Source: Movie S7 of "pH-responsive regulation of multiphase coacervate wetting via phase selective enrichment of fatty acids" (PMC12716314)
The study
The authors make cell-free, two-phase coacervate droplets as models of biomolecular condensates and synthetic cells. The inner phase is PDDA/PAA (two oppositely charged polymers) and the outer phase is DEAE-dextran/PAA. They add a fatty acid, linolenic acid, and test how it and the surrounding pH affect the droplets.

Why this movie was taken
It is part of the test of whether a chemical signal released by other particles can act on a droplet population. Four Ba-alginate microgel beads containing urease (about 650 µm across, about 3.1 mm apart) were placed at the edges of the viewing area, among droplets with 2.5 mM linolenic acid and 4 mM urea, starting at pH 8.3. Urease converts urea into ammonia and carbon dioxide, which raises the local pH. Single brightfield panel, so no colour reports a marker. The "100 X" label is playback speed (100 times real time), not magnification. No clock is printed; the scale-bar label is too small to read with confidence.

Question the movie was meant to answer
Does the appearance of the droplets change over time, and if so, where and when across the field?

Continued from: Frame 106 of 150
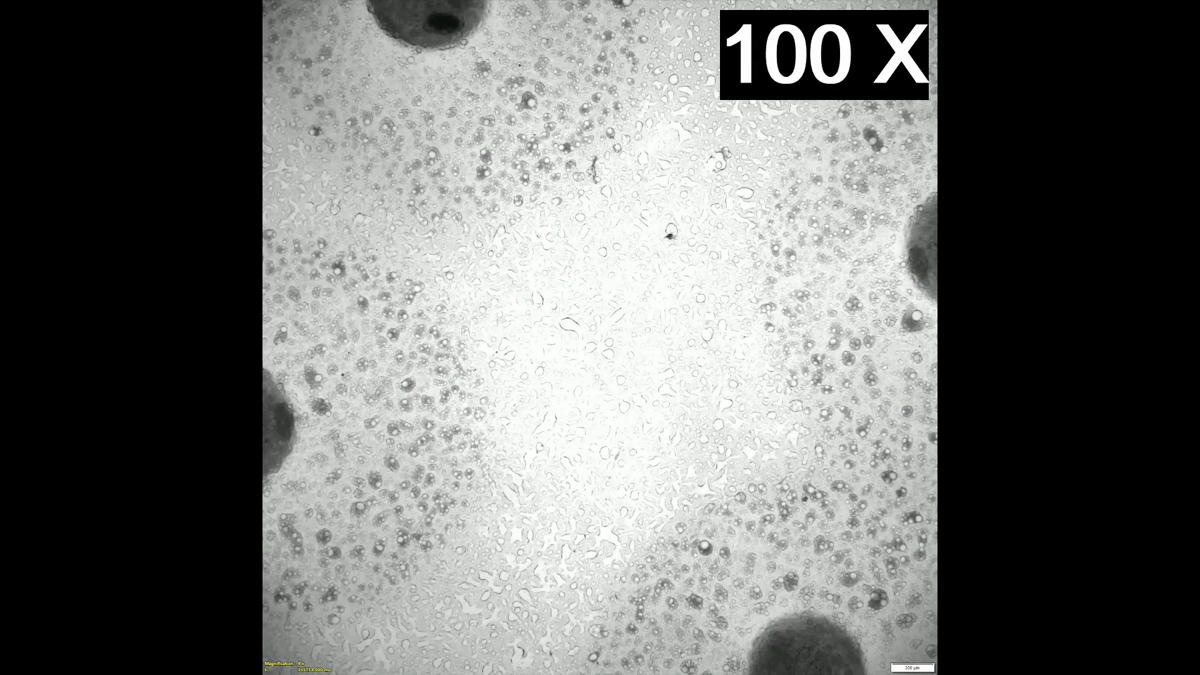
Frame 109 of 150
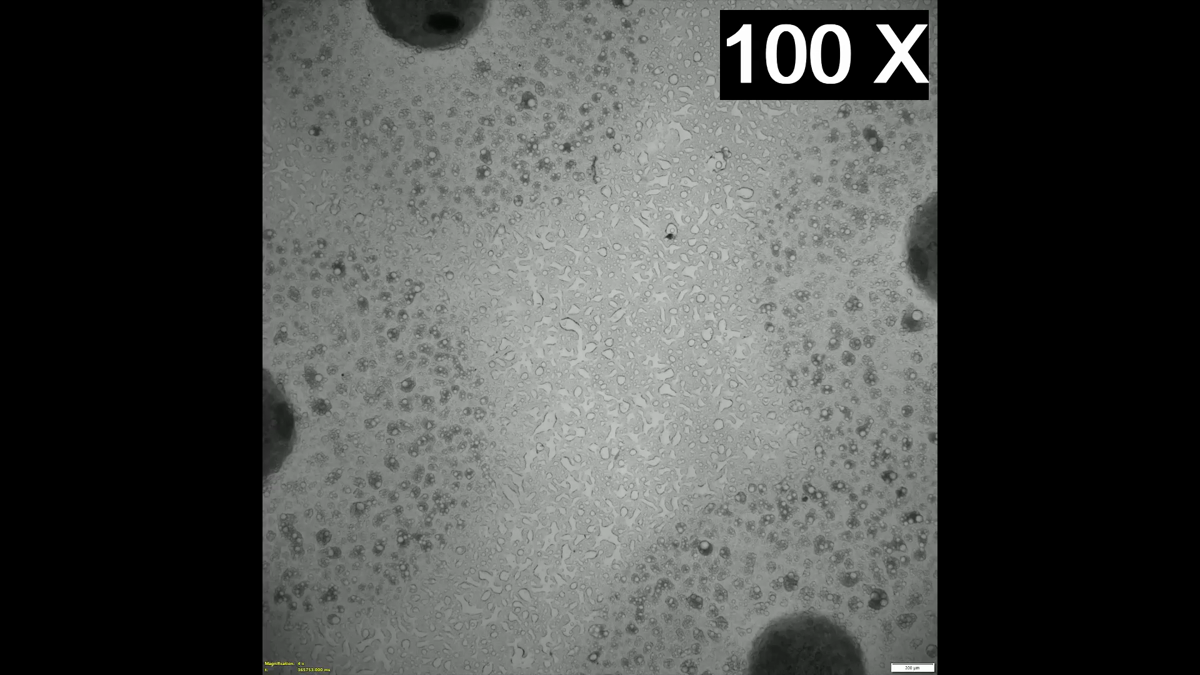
The droplet population shows no clear new conversion over these three frames, roughly 10 s. The whole field, beads included, dims together, so this is another exposure change. Beside the right-hand bead, the droplets keep the same lobes and dark bodies, and the front passes through the same domains.

The lower exposure confirms that the saturated centre still holds pale, spread domains, many branched, without dark bodies. Rounded pale droplets are mixed in, especially toward the right-hand front and between the upper and right-hand beads. Such droplets were already common between those beads at the start, so most need not be relaxing under a low dose of signal.

The time stamp reads about 366 s, with the left-hand zone roughly 1.6 bead diameters, about 0.9–1.05 mm, from its bead. The four fronts do not share one growth law: the upper and right-hand ones have slowed roughly as the square root of time, while the left-hand and lower ones are nearer a constant rate. Diffusion fits the first pair simply. The second pair probably also reflects continued base production, signals from neighbouring beads or an earlier unseen start, and none of this separates ammonia from barium.

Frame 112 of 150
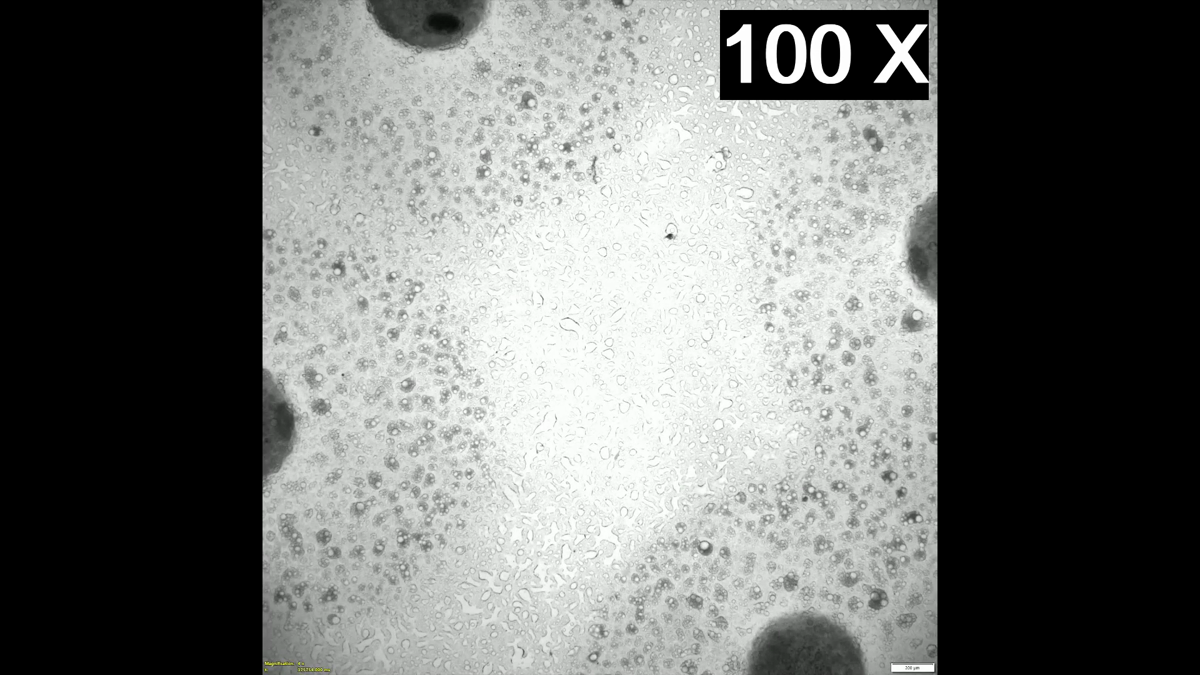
The droplet population shows no clear new conversion over these roughly 10 s. The whole field brightens together as the exposure returns to its earlier level, and saturation now hides the central droplets, so their fading is not dissolution. Beside the right-hand bead, the large dark droplet keeps its round bright compartment, neighbouring droplets keep their lobes, and the front passes through the same domains, as expected when diffusion and viscous remodelling are slow.

Both frames show a gradient within the converted zones. Next to the beads, many droplets are faint and grainy, while darker, lobed ones lie farther out. These inner droplets were darker soon after the front passed: in the ring about half a bead diameter wide around each bead, the dark area has fallen by roughly a third to a half from its early peak. So they have changed, rather than simply starting fainter. Droplets exposed longest, at the highest dose, may be losing polymer or fatty acid as DEAE-dextran loses charge, or their vacuoles may be merging, opening or emptying into the surroundings, which would scatter less light.

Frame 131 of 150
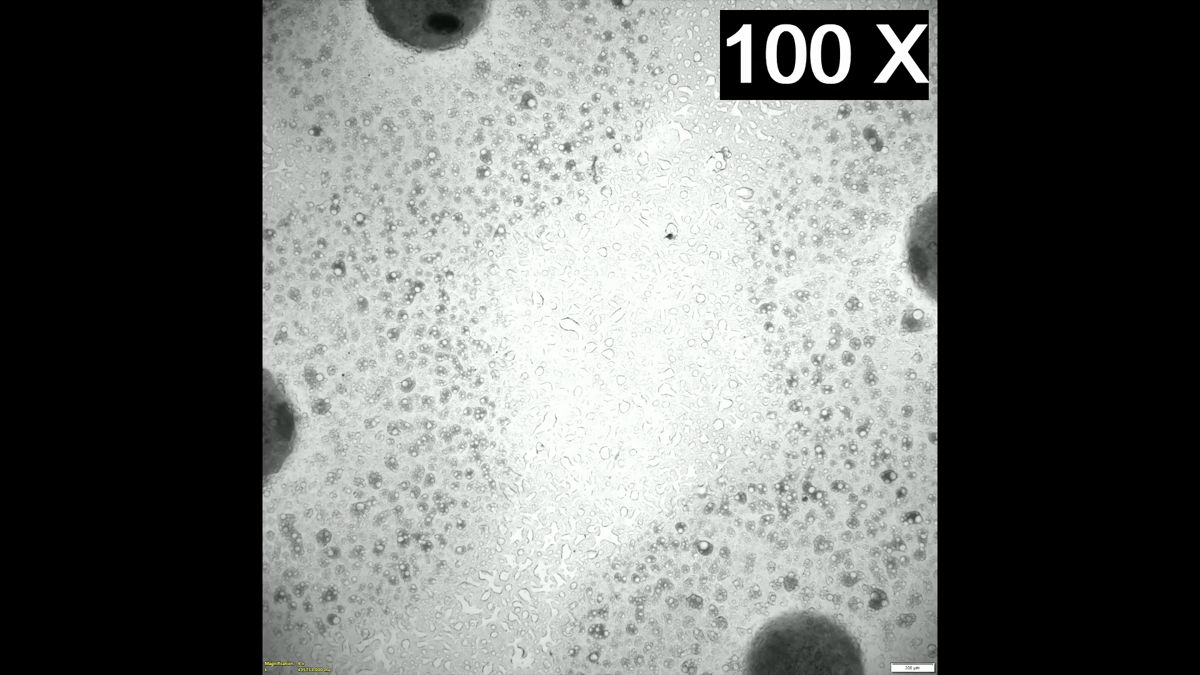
The signals from the upper and left-hand beads now convert the droplets between them, joining a second pair of zones. Most of the pale strip filled with dark, lobed droplets over about 60 s by the time stamp, and one rounded pale droplet gained a dark surround around its bright centre. Many domains here had already become shorter and rounder while pale, which supports shape relaxation before darkening at low dose. A pale, branched patch survives at the field edge, although it is about as close to the upper bead as the converted strip. Probably the two signals add most strongly between the beads, though its larger domains may simply respond later.

The two wider gaps between beads remain pale, so bead spacing predicts where zones join. Elsewhere the fronts gained only about a seventh of a bead diameter, recruiting a large droplet ahead of the lower bead. The central population remains pale, presumably below threshold.

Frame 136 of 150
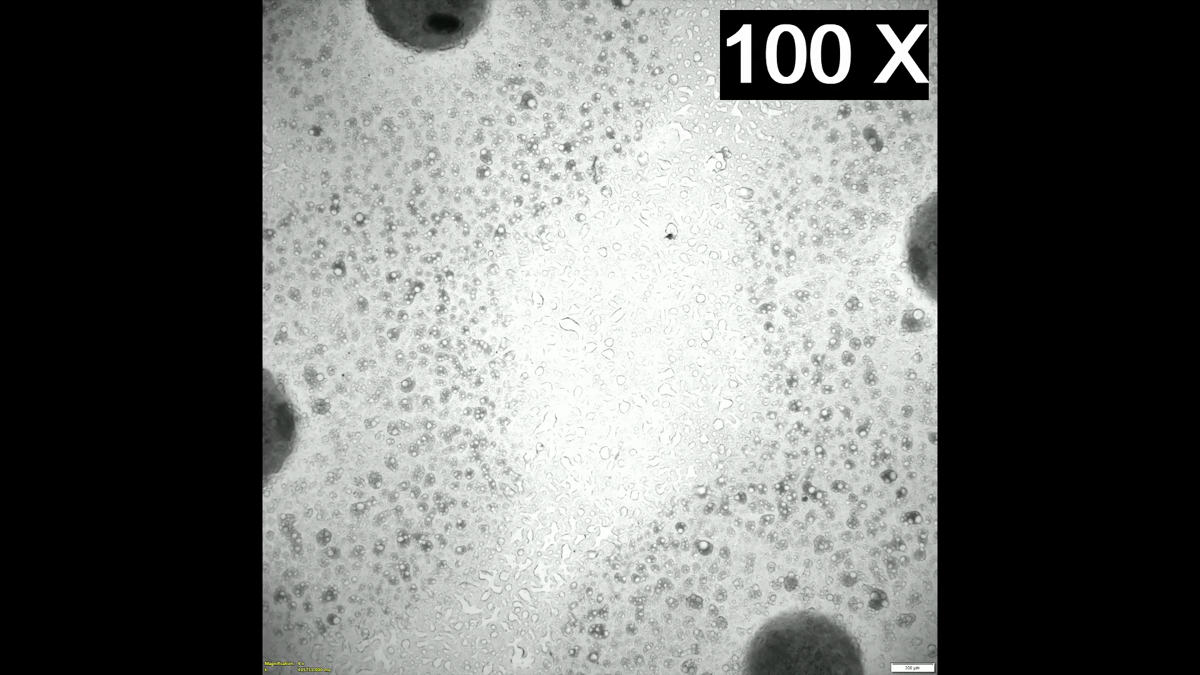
The signal recruits only a thin further shell of droplets, about one droplet wide where it is clearest, ahead of the lower bead, over an interval too short for more. There, small droplets along the front turn grey and grainy, and a pale droplet with a bright centre gains a darker rim, again consistent with conversion starting at the surface. A large star-shaped domain beside newly darkened small droplets stays pale and spread. Neighbours this close should receive nearly the same dose, so this supports size or contact with the glass, as well as distance, setting when a droplet switches.

The pale patch at the field edge between the upper and left-hand beads appears to be shrinking, which favours a delayed response there rather than resistance. Behind the front, the large droplet by the lower bead keeps its dark body and bright compartment, and older multi-lobed droplets keep their lobes, so coalescence remains slow. The central population stays pale and spread, presumably still below threshold.

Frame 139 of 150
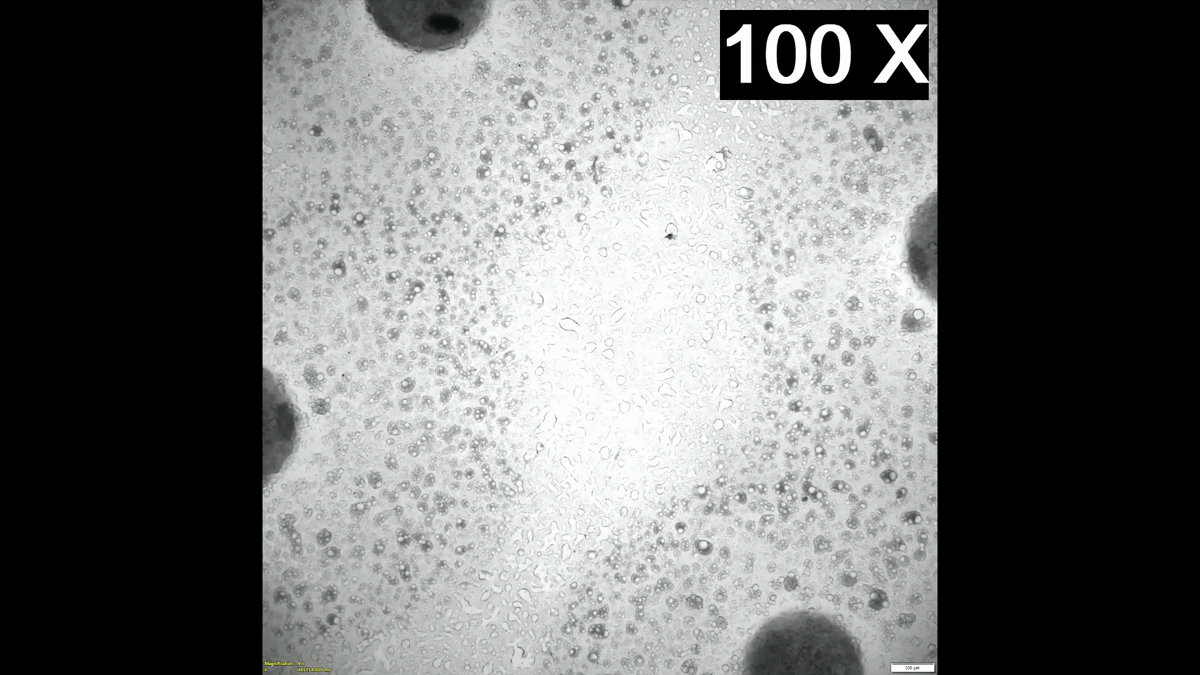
The signal is now crossing the large star-shaped domain ahead of the lower bead, from the side facing that bead. Its near arms have turned grey with small bright lobes, while the far part of the star is still pale and spread. It was therefore late rather than resistant, and one domain can be switched at one end and unswitched at the other, as expected if the pH threshold moves across it. Farther along the same front, a small pale domain with arms has become a rounder grey body around a bright centre. The whole picture also refreshes and gains contrast in this step, so how much of this happened within these 10 s is uncertain.

Nearby, the pale droplet with a bright centre gained a thicker dark surround, and at the left-hand zone's rim an irregular domain darkened around bright lobes before rounding. Both fit vacuoles filling the outer phase while the bright PDDA/PAA core persists.

Older lobes still persist, so their coalescence is slow; outer phase left between the cores, perhaps with fatty acid at the interfaces, may hold them apart. The central population stays pale, presumably below threshold.

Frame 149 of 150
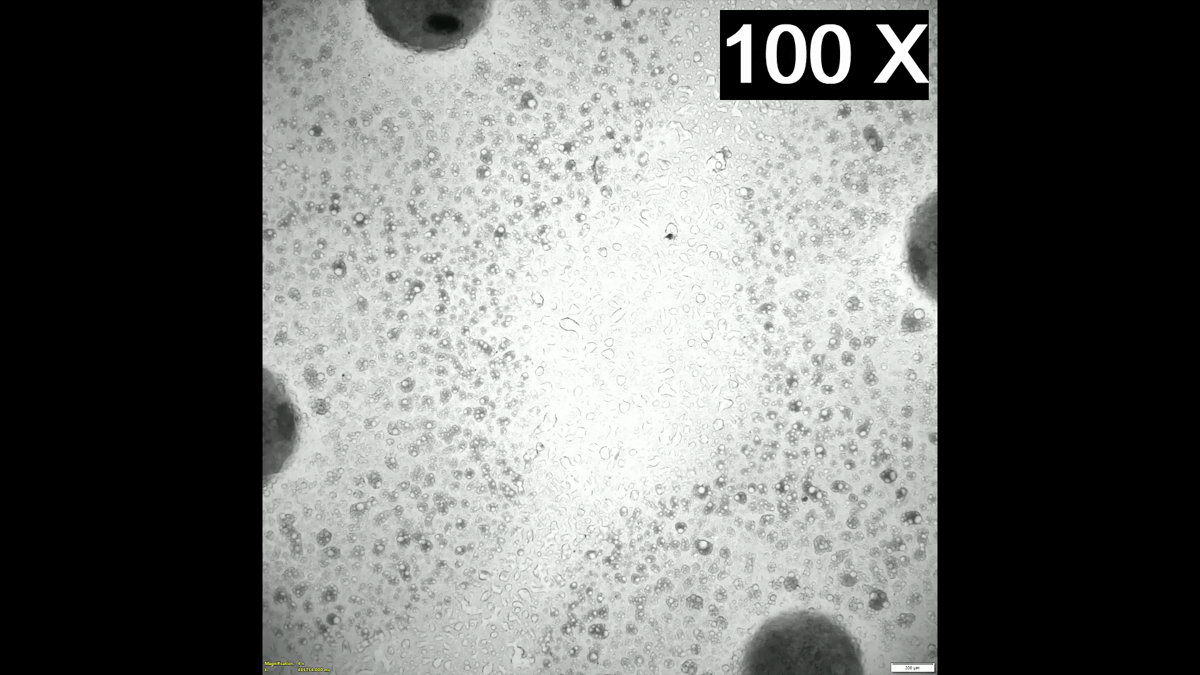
The urease beads' signal is still recruiting droplets as the movie ends, but only another shell about one droplet wide, over about 30 s by the time stamp. The advance is clearest ahead of the lower bead, where pale domains at the front become grey and lobed, and a rounded droplet just beyond gains a darker rim, again suggesting conversion from the surface inward. The right-hand and left-hand fronts gain less.

The strip between the left-hand and lower beads narrows, yet its larger domains stay pale and mostly irregular, so these two zones have not joined. Behind the front, the large droplet by the lower bead keeps its bright compartment and many older droplets keep bright lobes, so the converted state lasts for minutes, even as the bodies nearest the beads turn paler and grainier.

The centre remains pale and spread, probably below threshold rather than unresponsive. The pattern fits base diffusing from four sources and vacuolating the outer phase. Basic buffer without beads gives similar inclusions elsewhere in the study, so base is a sufficient cause, but only urea-free or urease-free beads would exclude a contribution from barium.

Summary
Urease in the four beads presumably makes ammonia that diffuses outward and raises pH. This should ionise linolenic acid and reduce charge on DEAE-dextran, weakening polymer binding in the outer phase so that watery vacuoles separate inside it. The study's caption names this response vacuolisation of the outer phase. At about 6 s, droplets within roughly 0.4 bead diameters are already rounder and darker, while distant domains are pale, many angular or branched. Beside the left-hand bead, this converted zone reaches about 1 bead diameter by 165 s, 1.4 by 285 s and 1.9 by 495 s. Right-hand and lower zones meet by about 6 min, and upper and left-hand zones by about 7 min.

At the front, droplets become dark and grainy around round, bright compartments. In the study's processed fluorescence movie of this field, about 86% of the clearest bright compartments fall on PDDA/PAA (about 36% expected by chance), so most are inner cores, and the dark body is the vacuolated outer phase. Large domains take tens of seconds to convert, some from the side facing the bead. Conversion lasts for minutes but continues to evolve, and many older droplets become paler and foamy. The centre remains largely unconverted.

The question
Yes, droplet appearance changes, and the movie answers when and where clearly. Frame 1 shows converted halos around all four beads. Frames 50, 85 and 112 show them expanding, and frame 149 shows large converted zones surrounding a pale, spread centre. The upper–right and left–lower gaps also remain incompletely converted. Saturation hides detail in the centre, but the dimmer frames 82 and 109 confirm its unconverted state at those times. The onset is missing because conversion began before frame 1. The movie supports a signal from the beads, but only partly supports urease-generated base as its cause, since pH is not measured and no urea-free or urease-free control appears. Another movie of the study shows basic buffer alone producing inclusions in the outer phase, so base is sufficient.

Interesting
1. Darkening is strongest near the front, and droplets left behind it fade: close to each bead, the dark area falls by roughly 40–60% from its early peak by the end, and the large droplet by the right-hand bead develops a grainy body with its bright compartment at one edge (frames 50–149). Vacuoles may merge or empty, or continued base exposure may strip polymer or fatty acid from the outer phase. The compartment at the edge may be a core starting to dewet. Confidence: high for the change, low for the cause. Test: labelled polymers and fatty acid, with stepped pH.

2. The fronts do not share one growth law. Up to about 6 min, the upper and right-hand fronts slow roughly as the square root of time, while the left-hand and lower ones stay near a constant rate. Bead output, neighbouring signals or droplet buffering may differ. Confidence: moderate. Test: single beads of known urease loading, with a pH dye.

3. The upper and lower bead profiles widen by roughly 7–8%, while their edges also sharpen and the beads shift slightly. Alginate may swell as barium crosslinks are lost or exchanged, which would release barium. Confidence: low to moderate. Test: measure diameter and released barium with urease-free beads and barium-free carriers.

4. Some pale domains shorten before darkening, while larger neighbours switch later. Shape relaxation may need less base than vacuolisation, with size or glass contact setting the delay. Confidence: moderate for the order, low for thresholds. Test: uniform pH ramps with size-sorted droplets on different glass coatings, alongside a pH dye.

